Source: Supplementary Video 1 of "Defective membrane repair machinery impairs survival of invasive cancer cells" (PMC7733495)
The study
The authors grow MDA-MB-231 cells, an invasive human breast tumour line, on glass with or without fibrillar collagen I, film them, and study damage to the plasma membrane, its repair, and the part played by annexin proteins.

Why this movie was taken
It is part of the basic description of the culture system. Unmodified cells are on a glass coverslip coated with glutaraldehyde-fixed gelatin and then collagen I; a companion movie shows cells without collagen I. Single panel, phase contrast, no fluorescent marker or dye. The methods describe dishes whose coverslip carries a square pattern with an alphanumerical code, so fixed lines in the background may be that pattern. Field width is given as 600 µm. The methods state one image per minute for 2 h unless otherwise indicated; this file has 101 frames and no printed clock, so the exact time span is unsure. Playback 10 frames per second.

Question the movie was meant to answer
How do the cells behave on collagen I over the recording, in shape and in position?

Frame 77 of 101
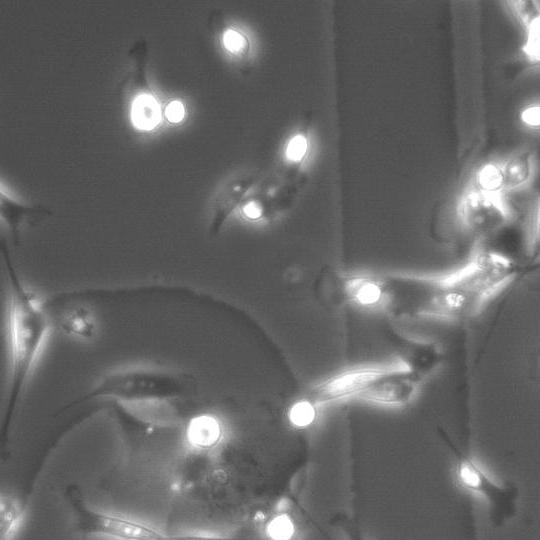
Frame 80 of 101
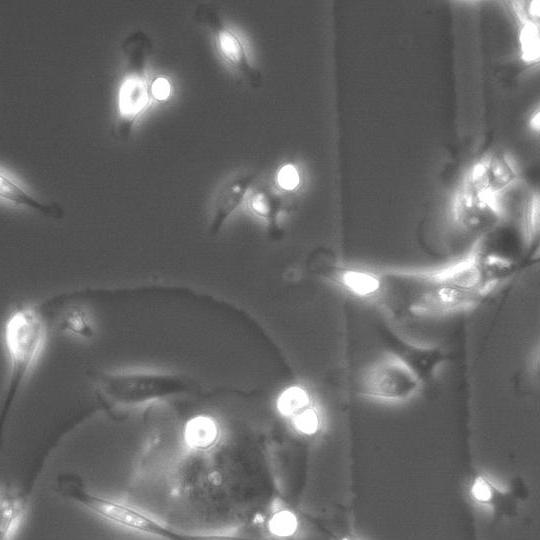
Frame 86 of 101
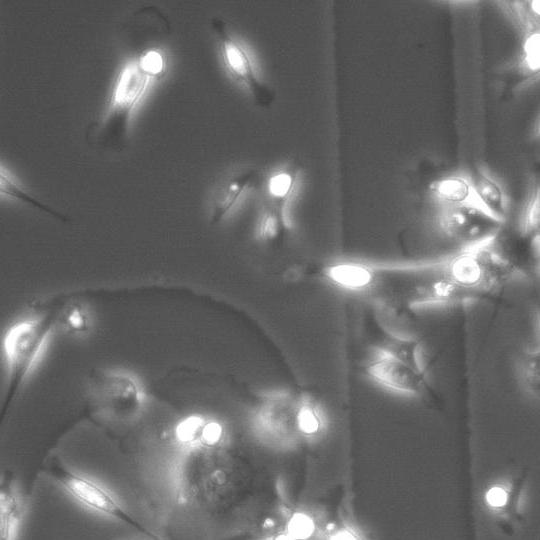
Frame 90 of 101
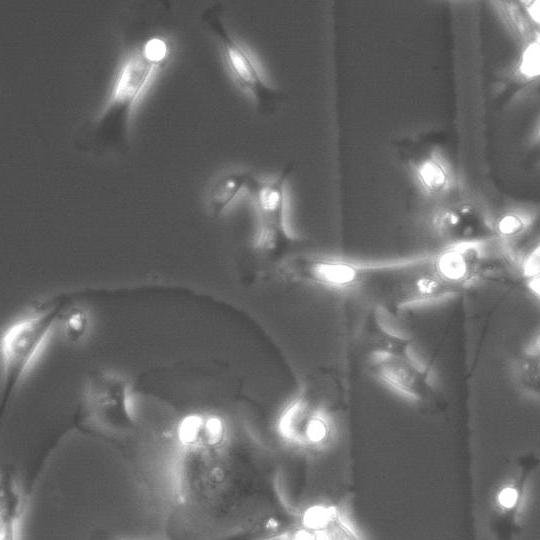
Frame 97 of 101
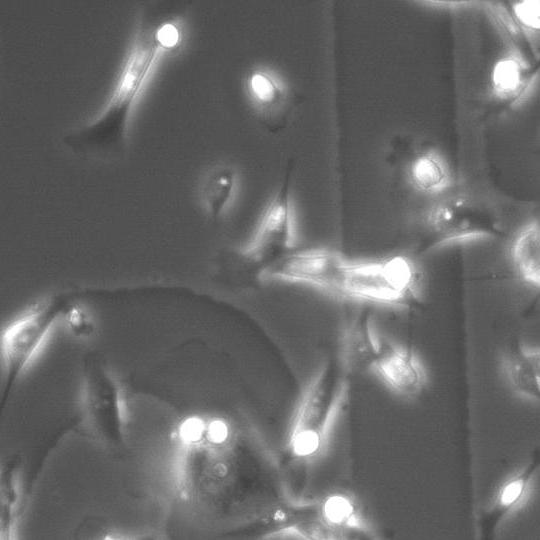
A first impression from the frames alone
Cells sharing one junction release in the same frame step. Seen: the upper edge cell's taut tail, its flat neighbour and a stretched third cell meet at or near a very dark junction in frames 77-86. In one step the tail is lost, the neighbour rounds, the third cell shortens and the junction disappears. Inference: the cells shared a loaded anchorage, and one failure passed its load to the others. The dark junction could be a condensed collagen knot or a dark cell that itself let go.

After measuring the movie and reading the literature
Two touching cancer cells move apart together
Once in this movie a cell loses its tail in the same frame step as its touching neighbour rounds up, but the dark spot they seemed to share was already mostly gone and only one of three cells moved away from it, so this looks like two touching cells parting, or chance, rather than one shared anchor failing.

The tests that would prove a cause cannot be run here: no adhesion or force marker, no cut, one event, about 2 min per frame. I also did not count how often one of two touching cells lets go alone. What follows is limited to what moved, when and where.

Cells crawling on collagen stretch out, hold on by the rear, and let go. The first reader thought three cells held one dark spot and that its failure freed them together.

The core is real. Between frames 86 and 87 an edge cell's bright tail goes and its flat neighbour becomes a round body. Drift and repeated frames do not explain it. Matching Fig. 1a by eye gives about 2 min per step, so 'together' means within two minutes.

The rest is weaker. Only 2 of the 4 listed changes belong to that step. The dark patch has lost about 65% of its dark pixels by frame 86, and the third cell, cut by the border, begins to change at 85-86.

Direction speaks against a shared anchor. Of three cells, one moves away from the point where the tail ended, one moves towards it (20 to 7 um), and one slides down the border, where a second body makes it hard to follow. Two of two other cells at the point do not jump in the step, although one drifts away later.

I think two touching cells parted, at about 45%. Their distance grows from about 45 to 59, 78 and 96 um over frames 86-89 (arithmetic). It starts a step early and keeps its pace, so it resembles walking apart as much as a snap. Attachment and tension between them are inferred. Chance is nearly as good: groups of three large changes occur in 7 steps against 5.5 expected, and the count finds planted groups. An earlier, looser version gave a slight excess, 16 against 10.2. The collagen-free movie gives 6 against 2.6, so grouping is not special to collagen.

The parts of the paper read do not describe joint release, and Fig. 1a ends before the event. Paired separation at a tense contact is known: fly haemocytes retract together (PMC4398973), and neural crest cells part when their adhesion is cut (PMC5988567). What remains new is at most one uncontrolled example in this cell line.

I score it low: one real local event, with the shared-anchor reading not supported.

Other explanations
1) Independent retractions falling in the same roughly 2-min step in a crowded patch. For: 7 grouped steps vs 5.5 by chance in this movie; 2 of 4 changes begin earlier. Against: two touching cells moving in opposite directions. The chance test has little power for one rare event. About 38%.
2) One loaded shared anchor fails and passes load on (first reader). For: tails converge there, the patch is gone by 87, and the lower cell drifts away afterwards. Against: 65% of the patch is lost earlier, only 1 of 3 cells moves away from the point, and 2 of 2 other cells there do not jump in the step. About 10%.
3) Mainly optical: the wedge is halo or saturated overlap that vanishes when the neighbour rounds. For: 19% saturated. Against: the bodies really separate. About 7%.
The dark patch is probably a thin or overlapped cell region withdrawn or covered (inferred); a collagen knot is not excluded.

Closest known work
Nearest, PMC4398973 (opened by keyword): colliding Drosophila haemocytes retract their lamellae simultaneously when tension built at the contact is released, and the authors suggest the cell-cell adhesion may break. Same: paired movement apart after contact. Differs: fly cells, head-on collisions, seconds-scale actin imaging and laser cuts.
PMC5988567 (opened by keyword): neural crest cells build tension across the contact; 70% part within 3 min after the cell-cell adhesion is cut, against 20% without. Differs: N-cadherin cells, traction imaging.
PMC6863396 and PMC10881163, abstracts only: rear retraction in single cells.
Left as new: at most one uncontrolled example in MDA-MB-231 cells on collagen, with no mechanism.

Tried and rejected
Drift and repeated frames: rejected as causes. Lag-based pair counts not used: lag 0 is counted once and other lags twice, and both ends of one long cell make a pair. Two-change counts in a check not used: compared by mistake with a three-change null. An earlier null in a check (16 vs 10.2, range 6-15) was just above chance, with closer spacing that lets one cell count several times; a check used wider spacing and the excess went away (7 vs 5.5). Not done: a count of how often one of two touching cells lets go without the other, which the parting claim needs; faster imaging, adhesion labels and laser cuts cannot be had from these files.

